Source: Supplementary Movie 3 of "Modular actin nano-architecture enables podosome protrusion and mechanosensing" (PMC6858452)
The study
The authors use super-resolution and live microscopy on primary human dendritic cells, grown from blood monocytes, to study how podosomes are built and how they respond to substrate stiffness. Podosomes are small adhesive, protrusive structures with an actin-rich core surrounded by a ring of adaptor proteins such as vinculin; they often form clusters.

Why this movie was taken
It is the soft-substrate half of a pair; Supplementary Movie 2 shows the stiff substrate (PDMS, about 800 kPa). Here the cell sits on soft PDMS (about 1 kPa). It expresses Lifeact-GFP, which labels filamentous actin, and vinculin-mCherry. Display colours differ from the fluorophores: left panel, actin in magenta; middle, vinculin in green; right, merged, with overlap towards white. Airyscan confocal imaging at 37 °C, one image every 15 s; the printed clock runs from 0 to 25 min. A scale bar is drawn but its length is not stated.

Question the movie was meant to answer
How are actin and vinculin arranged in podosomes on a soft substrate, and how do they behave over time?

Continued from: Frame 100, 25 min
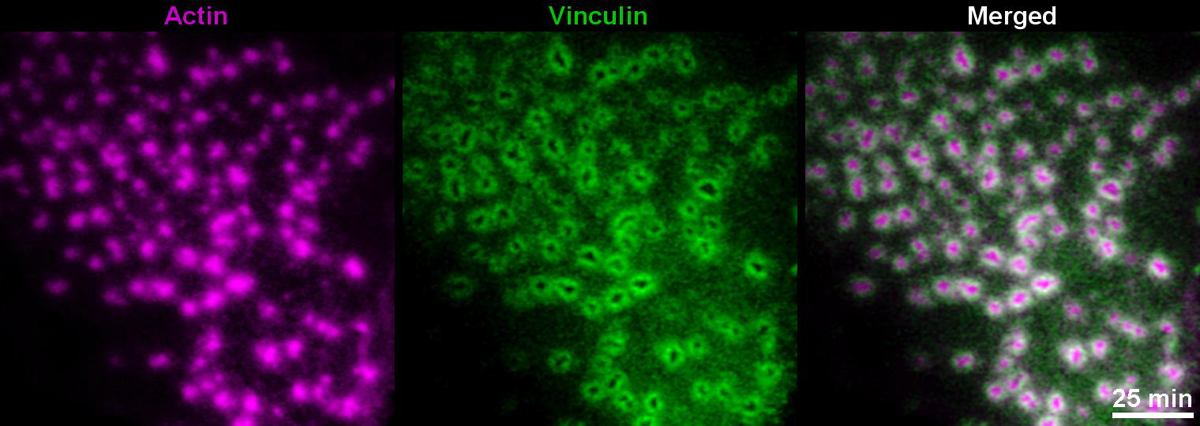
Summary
The dendritic cell grips the soft surface through a cluster of well over a hundred podosomes, each with an actin core closely encircled by vinculin. From other work, branched actin assembly pushes the core downward while contractile filaments, coupled to integrins through adaptors such as vinculin, balance that push (PMC10202956). Throughout 0–25 min the cluster persists while its units remodel: core shapes change within a minute or two, about three-quarters of the first cores can still be followed at 5 min, and about two-fifths at 10 min. Cores condense, split, open and refill, and their rings reshape with them. By 8 min a large border podosome has broken into smaller ringed ones as others mature nearby. Until about 11 min one stretch of the nearby margin retracts while podosomes beside a core-free patch weaken; from 12 min to the end the margin advances steadily past its starting position. Actin builds up in one lobed mass at 14 min, then spreads among smaller cores by 16 min. From 19 to 22 min the cell clears podosomes locally, leaving diffuse vinculin, then rebuilds some by 25 min. On the side of the cluster across from the advancing margin, cores become roughly a third to a half fewer. Local control of assembly, a shared actin pool, or both could explain this pattern.

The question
The movie answers the question well for this cell. Arrangement is clear: vinculin forms mostly separate, narrow rings hugging individual actin cores, with little resolved actin between neighbours, and the pattern lasts to 25 min. In the paired stiff-substrate cell, vinculin instead spreads into a mesh between cores: nearly one podosome spacing out it still has about 80% of its peak brightness, against about 60% here. Behaviour is also clear: a podosome's actin and ring vinculin rise and fall together (typical correlation about 0.9, with vinculin about 7 s behind, less than one frame interval). Nearby podosomes share only a weak tendency to change together (correlation about 0.15–0.2, against 0.06 for distant ones), and there is no cluster-wide synchrony. Weakly linked, largely individual podosomes are a reasonable inference, but fine connecting filaments may be unresolved. Other work on dendritic cells reports similar oscillation periods on soft and stiff PDMS, with coordination fading over shorter distances on soft (PMC10202956). This movie cannot show force, and one cell per stiffness cannot show that softness causes the difference.

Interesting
1. Some podosomes grow as neighbours shrink (12, 14, 22 min), which could mean competition for actin or Arp2/3. Confidence is low: across the cluster, neighbours tend slightly to rise and fall together, and opposite pairs are no commoner among neighbours than among distant podosomes. Photoactivating actin in one core and following its neighbours would test for transfer.

2. The core may lead its ring. Vinculin trails actin by about 7 s on average, one core disperses while vinculin still outlines it (22 min), and one new core brightens before its vinculin (25 min). Yet another core and its ring fade in step (21–22 min). Confidence is low to moderate, because the lag is shorter than the frame interval and could partly reflect the order in which channels were recorded. Faster simultaneous two-colour imaging, plus acute Arp2/3 inhibition, would test the order.

3. A dim podosome with a faint ring sits apart from the cluster and can be followed through the whole movie, drifting by about one podosome spacing while its actin falls to roughly half and then recovers. Isolation may slow turnover or limit growth. Confidence is low: it is one site, and a few clustered podosomes also last throughout. Comparing lifetimes and actin recovery after bleaching in isolated and clustered podosomes would test it.

